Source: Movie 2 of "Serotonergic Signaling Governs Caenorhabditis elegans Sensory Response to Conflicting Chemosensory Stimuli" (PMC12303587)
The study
The authors give food-deprived C. elegans an aversive pheromone (osas#9), an attractive extract of E. coli bacteria, or both together, and use mutants, neuron ablations and calcium imaging to ask how the nervous system handles conflicting chemical cues.

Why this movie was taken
It is one of two example movies showing the drop assay and how it is scored. Worms are starved for 1 h on an unseeded agar plate. A drop of about 5 nl, made with capillary tubing, is placed on the tail of a forward-moving worm; liquid reaches the head by capillary action, and the response within 5 s of contact is scored as avoidance or nonavoidance. One worm is seen in a single panel by transmitted light, with no fluorescent marker. The genotype and the liquid used (test chemical or solvent control) are not stated for this movie. No clock, scale bar or frame rate is given, and some frames are repeats.

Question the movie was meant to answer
How does the worm move before and after the drop is delivered, and how would its response be scored?

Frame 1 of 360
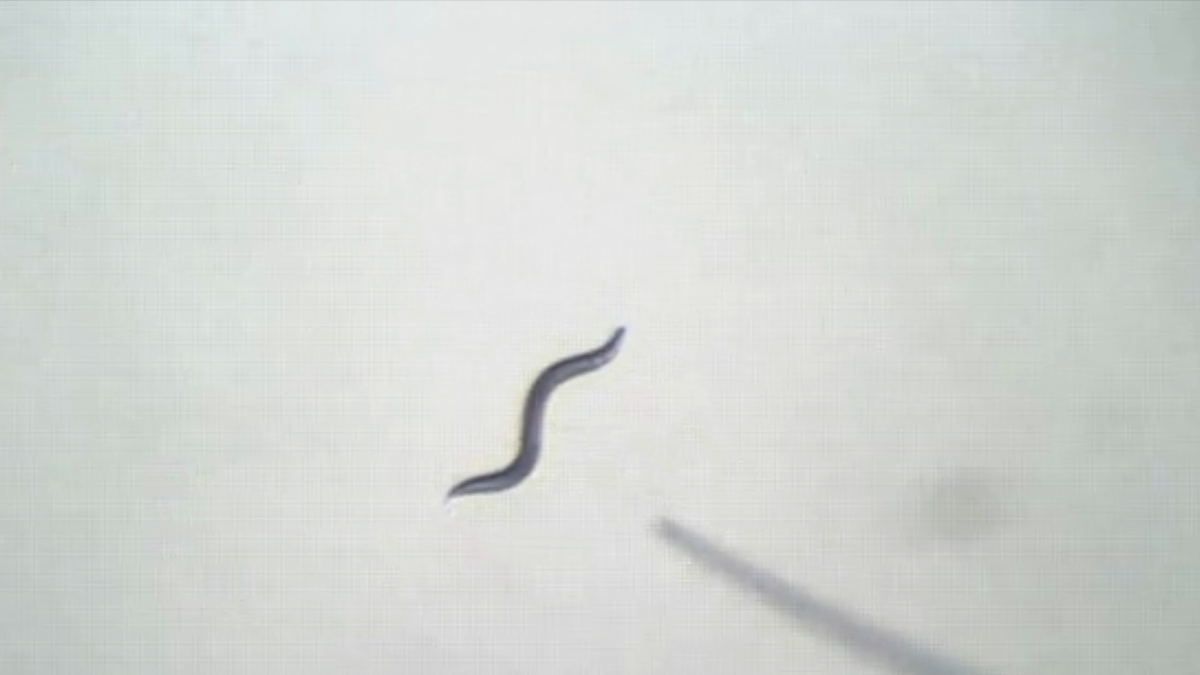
The worm is in its pre-stimulus state, holding the S-shaped posture of crawling, with no liquid around it and the capillary still out of focus above the agar. In C. elegans, motor neurons of the ventral cord contract dorsal and ventral body-wall muscle in alternation, and the bends push against the agar. Waves running head to tail, driven by B-type motor neurons and command interneurons such as AVB, move it forward; AVA and A-type motor neurons reverse the wave and back it up. The smoothly alternating bends fit an intact motor rhythm, but one frame cannot give wave direction. One end thins to a fine, pale point, probably the tail; the blunter opposite end, with paler tissue behind its tip, is probably the head and pharynx.

The assay tests how chemosensory input biases that forward/reverse choice. Ciliated amphid neurons open to the outside at the nose, and phasmid neurons do so in the tail. A drop on the tail should wick along the body to the head, where a repellent would be expected to trigger reversal, often with a turn, while a worm that keeps going would score as nonavoidance. One hour without food may shift that balance. The liquid and genotype are unstated, so the response alone cannot identify the cue.

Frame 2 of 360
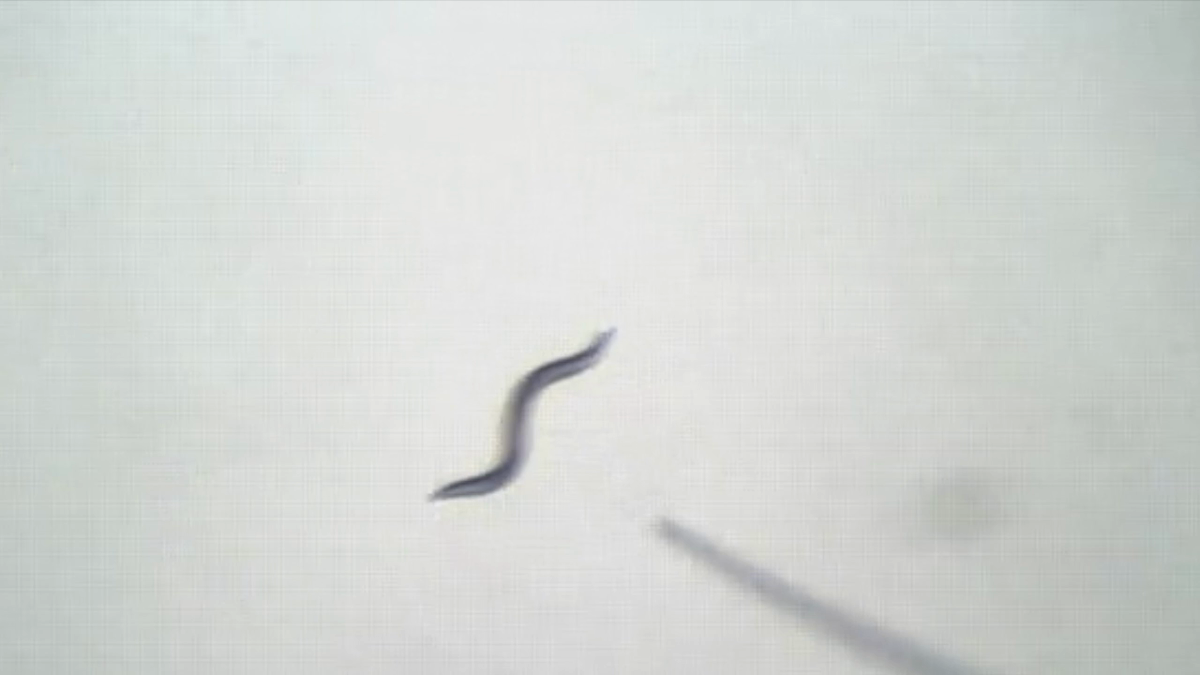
The worm is still undisturbed, with no liquid on it, and it made no crawling stroke that can be resolved. Head end, mid-body and tail end all shifted together by about 6% of a body length in nearly the same direction, while the capillary stayed where it was. In crawling, each segment follows the track of the one ahead, so bends stay on the agar and the body slides through them; here the bends moved with the body, mostly sideways across the mid-body. The plate was therefore probably moved under the worm.

The shift happens to point toward the tapered end I called the tail, but a passive shift says nothing about which end leads, so that assignment stands as probable. The blunter tip looks a little straighter than before. That could be a small swing by head and neck muscles, but motion blur in this frame makes it uncertain. B-type motor neuron drive cannot be judged yet, and there is no chemosensory response to score.

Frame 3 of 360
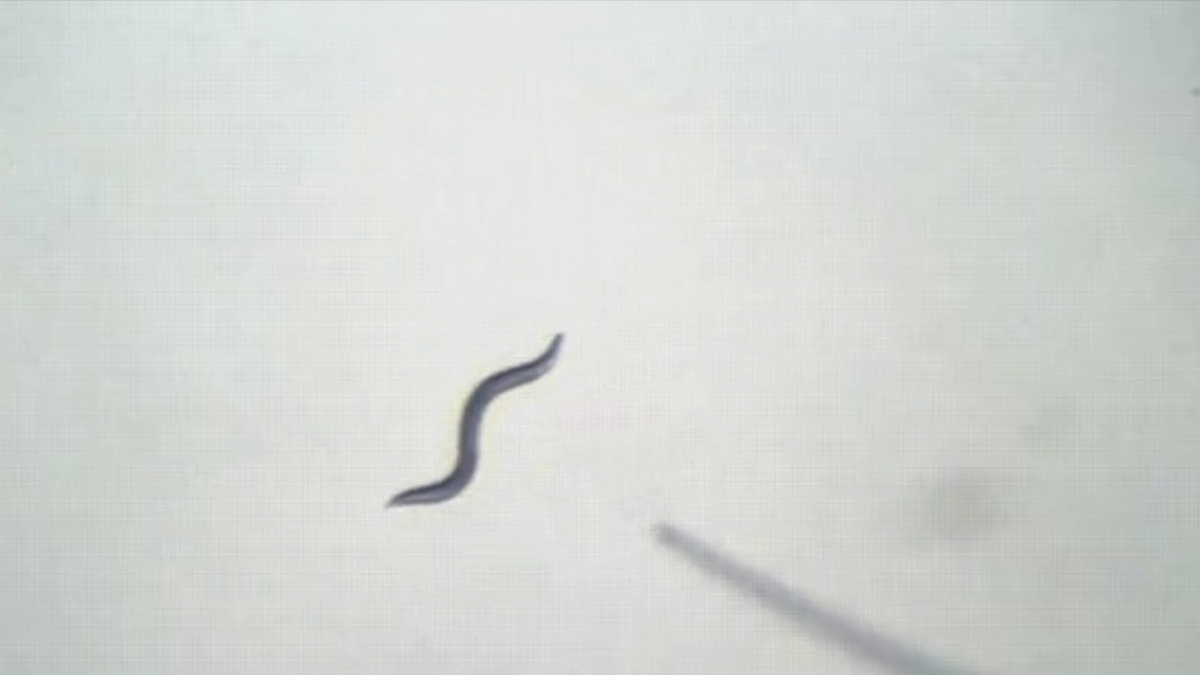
The worm is still in its pre-stimulus state, with no liquid on it, and it made little or no crawling stroke of its own over this interval. Its whole body shifted almost as a rigid unit, now by nearly a fifth of a body length. Both ends and the mid-body moved by similar amounts in the same direction, sideways across the mid-body, while the main bends kept nearly the same places along it. In crawling, muscle contraction passes bends along the body and each segment follows the track of the one ahead. The plate was therefore probably moved, perhaps to aim the drop, and a speck entering the field fits this.

The direction of such a shift cannot tell head from tail, so the tapered end remains the probable tail on shape alone and crawling direction is still open. The blunter tip looks more hooked, which could be a small muscle-driven bend, but motion blur in the previous frame makes that uncertain. There is still no response to score.

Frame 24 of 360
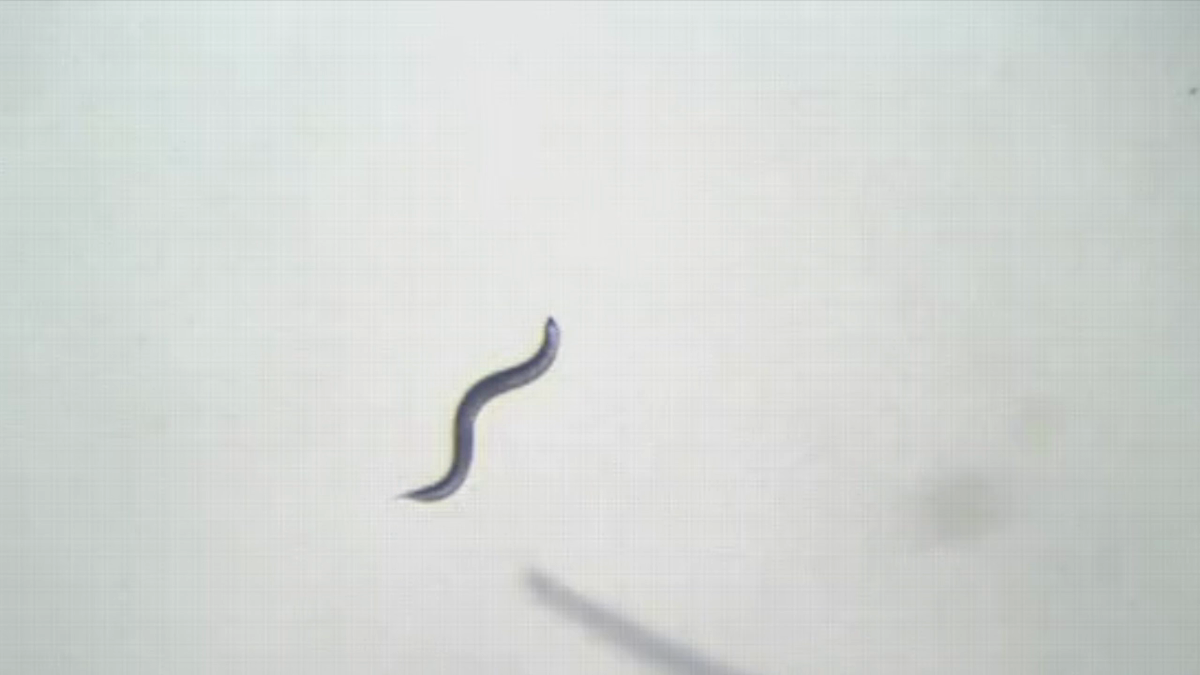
The worm is now crawling forward under its own power. Its head tip first advances, then swings over to the opposite side, starting a new bend at the front. The other end, drawn out to a fine point, slides a short way up the path of the body ahead of it, while the main bends stay nearly fixed on the agar, so this is not another plate shift. That largely settles the question left open in frame 3: the swinging, leading end is the head and the tapered, following end is the tail.

Head and neck motor neurons probably drive the swing by contracting muscle on one side, and the B-type motor neurons of the ventral cord then pass the bend backward, partly by sensing the curvature of the segment ahead. Progress is slow, well under a tenth of a body length.

The capillary moves toward the tail side but remains out of focus, with no visible drop, so this is baseline forward movement and there is nothing to score yet.

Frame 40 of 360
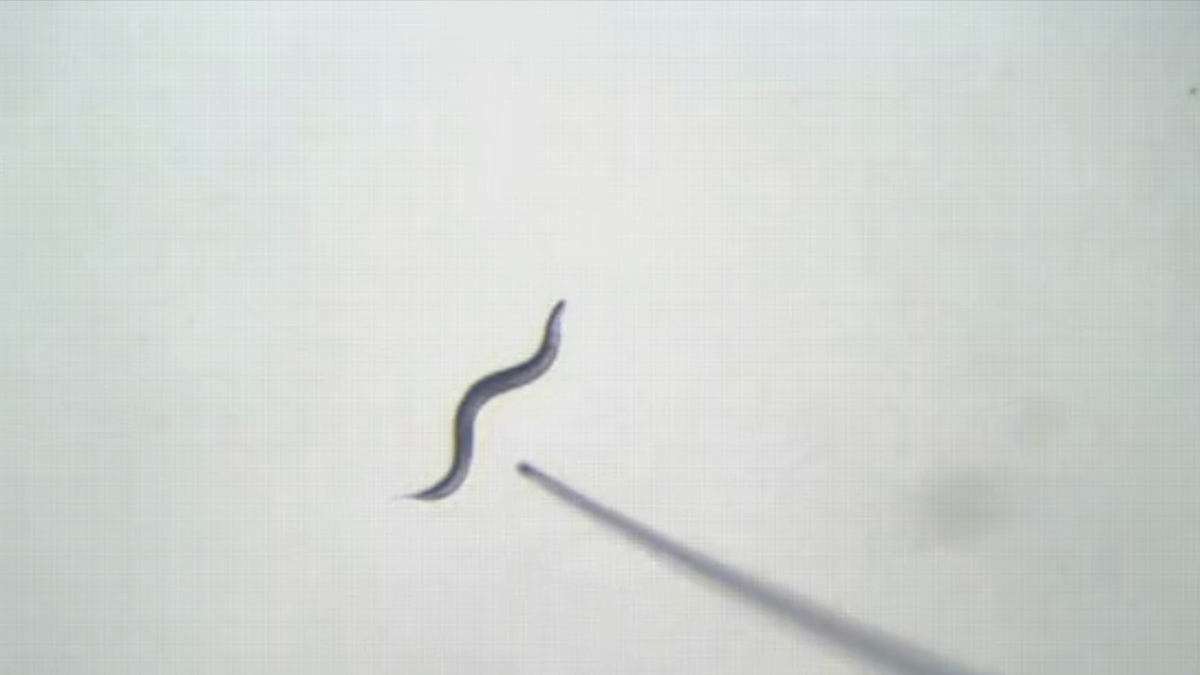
The worm keeps crawling slowly forward and begins the next half-cycle of its head swing. The tip, which had been curled to one side, straightens and advances, then tilts to the opposite side, leaving a fresh counter-bend at the neck. The tail tip creeps only slightly after it, and the main body bends hold their places on the agar, as expected when segments follow the head's track.

Contraction has probably switched between the dorsal and ventral head muscles, which in other work are driven by motor neurons such as SMD and RMD. The same swing sweeps the amphid openings from side to side, so it can serve sampling as well as steering.

The capillary has come into focus beside the posterior body, so it is near the agar plane, but it is not touching the worm and no liquid is visible around the animal. The worm neither reverses nor speeds up noticeably as it approaches. This remains baseline forward movement, and the 5 s scoring window has not visibly begun.

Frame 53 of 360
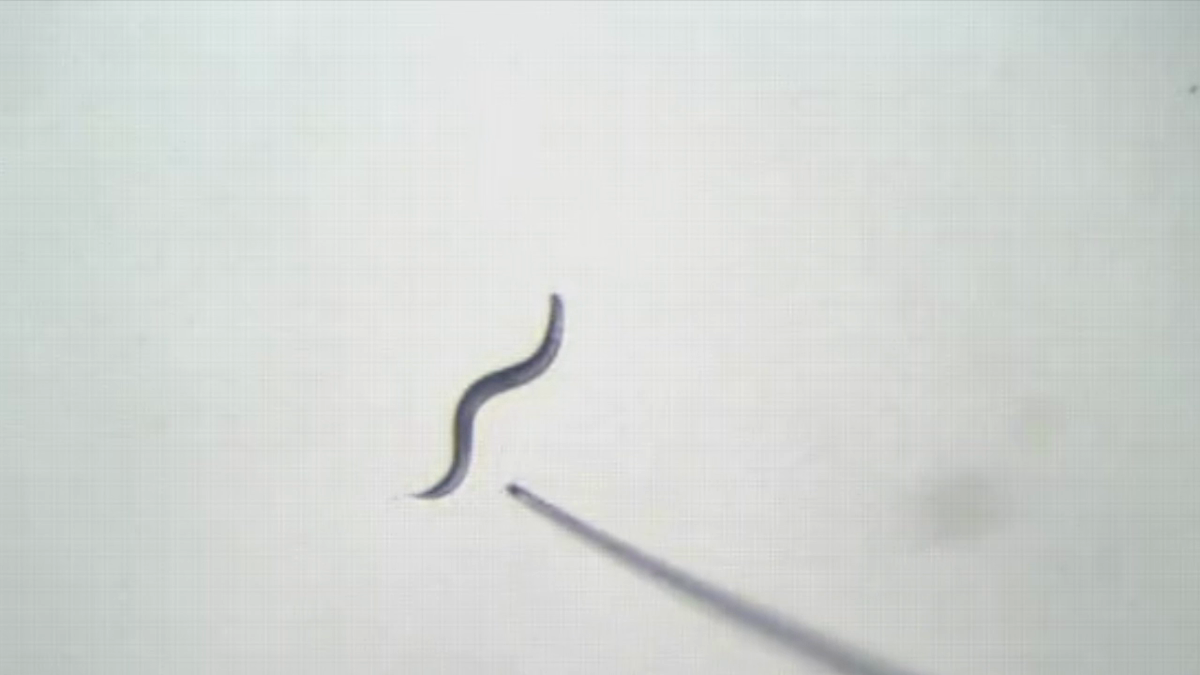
The worm swings its nose back instead of building a body bend from the previous tilt. The tip first straightens, holds nearly steady, then curls to the opposite side, so the shallow counter-bend at the neck disappears and the front of the body forms one smooth curve. This corrects frame 40: that tilt was not the start of a bend that travelled down the body, but probably a small exploratory head movement on top of the slower crawling rhythm. In other work, head motor neurons such as RMD, with nose sensory neurons such as IL1 and OLQ, shape such movements separately from the ventral cord wave.

Forward progress is very small: the nose gains a little ground, while the main bends and tail barely move. The worm has nearly paused, but it has not reversed.

The capillary tip now sits nearer the tail without touching it, and no liquid surrounds the animal. The near-pause therefore cannot be scored as a response to the drop.

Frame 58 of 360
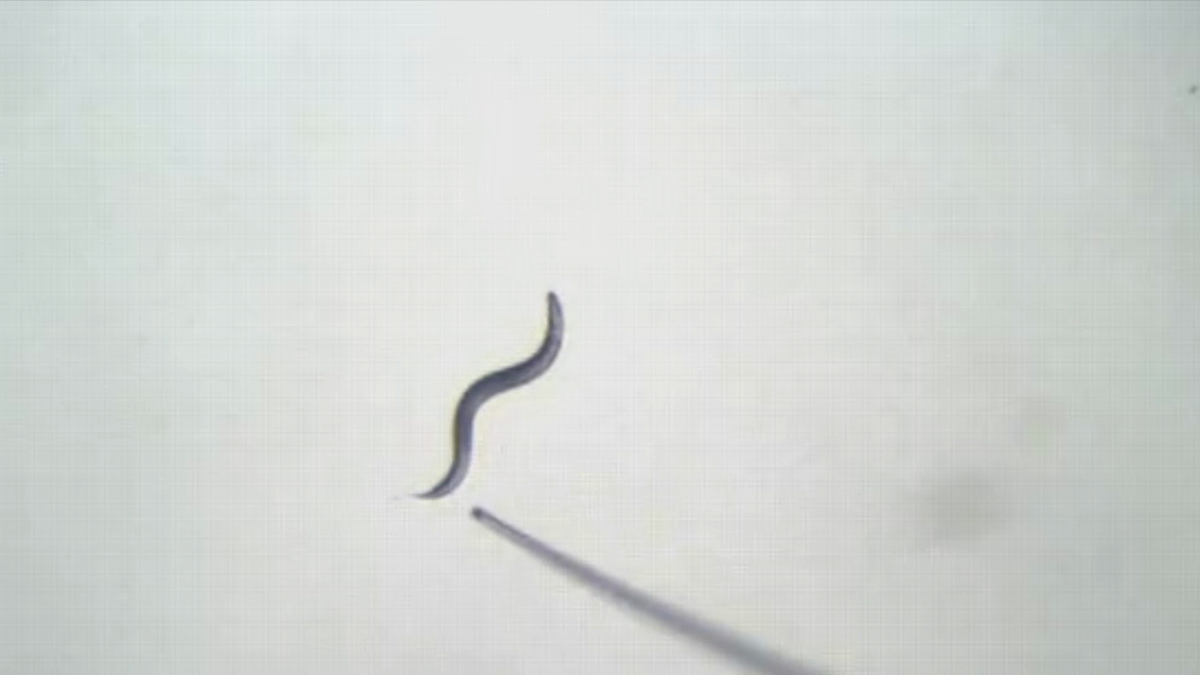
The worm begins to creep forward again after its near-pause, while its head stays the most active part. The nose tips slightly further toward the side it was already curling to, deepening the single smooth curve of the front. The tapered rear slides about 2% of a body length up the body's track and the mid-body bends hold their places on the agar, so this is a slow forward stroke with good grip and not just a held posture. Muscle on the inner side of the head curve is probably still shortening, while B-type motor neurons restart a weak wave behind it.

The capillary now lies close beside the tail, still separated from it by a gap, and no liquid outlines the body. The tail moves somewhat faster than in the previous interval, but only back to about its earlier crawling pace. Because this starts before contact, it need not involve touch receptor neurons such as PLM, which in other work trigger forward movement after posterior touch. The phasmid and amphid neurons have not visibly met the drop, and scoring has not begun.

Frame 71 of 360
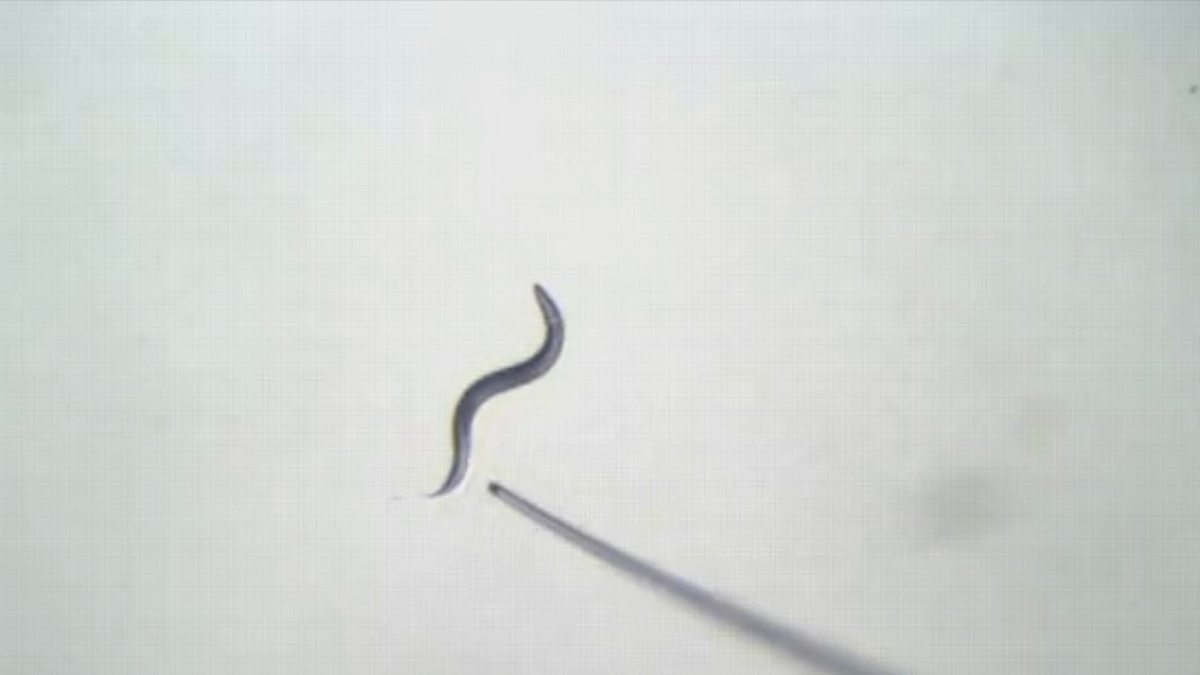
The worm is crawling forward again at least as fast as before its pause, through a touch or near-touch by the capillary, and it has not reversed. The capillary closes the gap to the posterior body, meets or nearly meets it just ahead of the tail, then backs away. Over the interval the tapered rear slides about 6% of a body length up the body's track, while the main bends stay in place on the agar and come to lie nearer the tail, as expected when B-type motor neurons sustain the forward wave. The nose keeps curling to the same side and gains a little ground.

This speed-up fits forward drive from PLM-type posterior touch neurons, but it had begun before the capillary arrived, so touch cannot be named as its cause.

A bright rim lines the touched side of the tail, which might be a trace of liquid, yet no drop hangs at the capillary mouth and no pool surrounds the worm. Delivery is therefore not established. If liquid is there, the phasmid openings would meet it first; in other work phasmid neurons oppose reversals driven by the amphids (PMC8045692). Nothing shows liquid at the nose, so the 5 s window has not visibly begun.

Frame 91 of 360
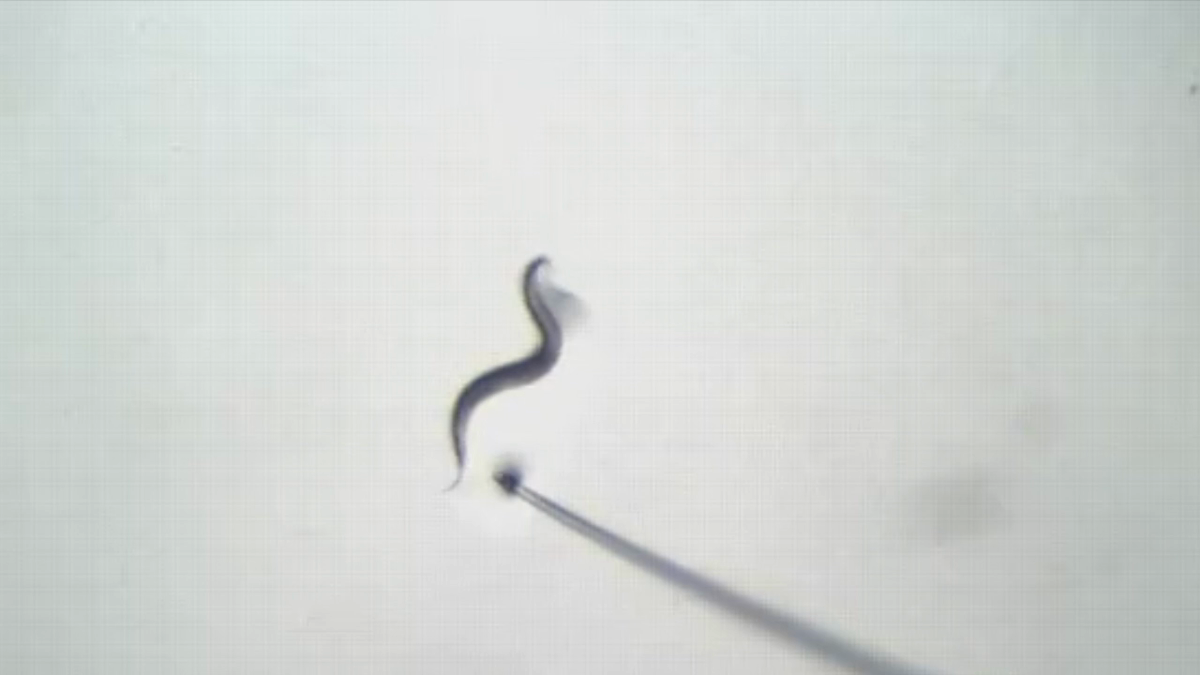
The drop has now been delivered and has very probably reached the head region, and the worm makes its strongest forward stroke so far. A dark, refracting bead forms at the capillary mouth and comes up beside the tail. A shadow then appears on the outer side of the neck bend and spreads along the head as a hazy wedge, as expected if liquid wicks along the body and forms a meniscus there.

The body slides roughly 13% of its length along its own track: the main bends stay on the agar but come to lie nearer the tail, and the rear tapers out of its old position. That is a faster forward pace than in the earlier intervals, consistent with B-type motor neurons driving a well-gripped wave. Posterior touch or tail chemosensation might add to it, though the worm was already speeding up.

Only after the shadow spreads does the head stop curling to its earlier side, advance and hook toward the wet side, so that the wedge comes to lie in the hollow of the new curve. Head motor neurons have probably begun a new half-cycle; this could be the ordinary swing, exploration, or a first response to the liquid. AVA has not visibly taken over.

Amphid openings are probably wetted by now, so the 5 s window has likely begun, with no reversal so far and no final score yet.

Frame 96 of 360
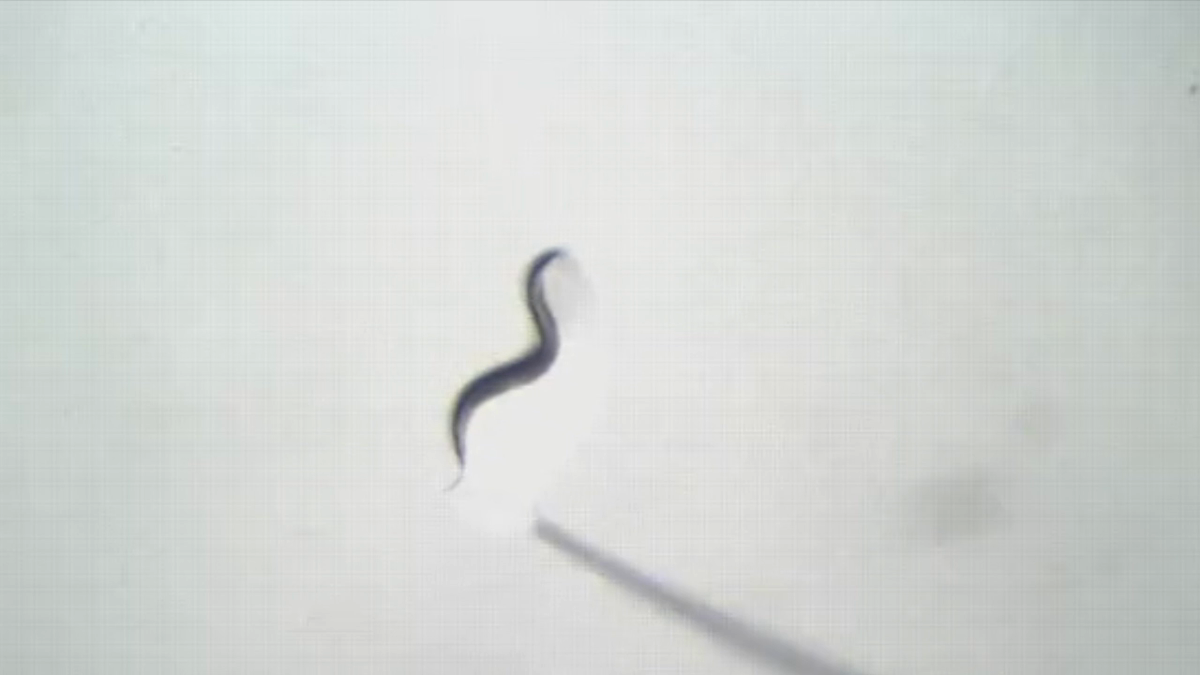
The worm now very probably has liquid at its nose, and it keeps pushing its head forward instead of backing up. The pale film beside the trunk now looks like a continuous pool from tail to neck, and the haze at the neck thins and spreads until it fills the hollow of the head curve up to the tip. Surface tension probably draws the liquid along the cuticle. Wetting of the amphid openings is clearer here than while the wedge lay along the head and neck, although its first moment cannot be fixed.

As the film spreads, the nose gains about 7% of a body length and extends its hook toward the wet side, while the main bends and tail scarcely move. Head muscles are probably continuing the half-cycle already under way, with no sign of an AVA-driven backward wave. The body's forward slide has slowed at the same time. This is too soon to call nonavoidance, because sensory input must still pass through interneurons to the motor circuit.

The dark bead vanishes as the capillary withdraws, so delivery looks finished, and later movement is less likely to reflect the capillary itself.

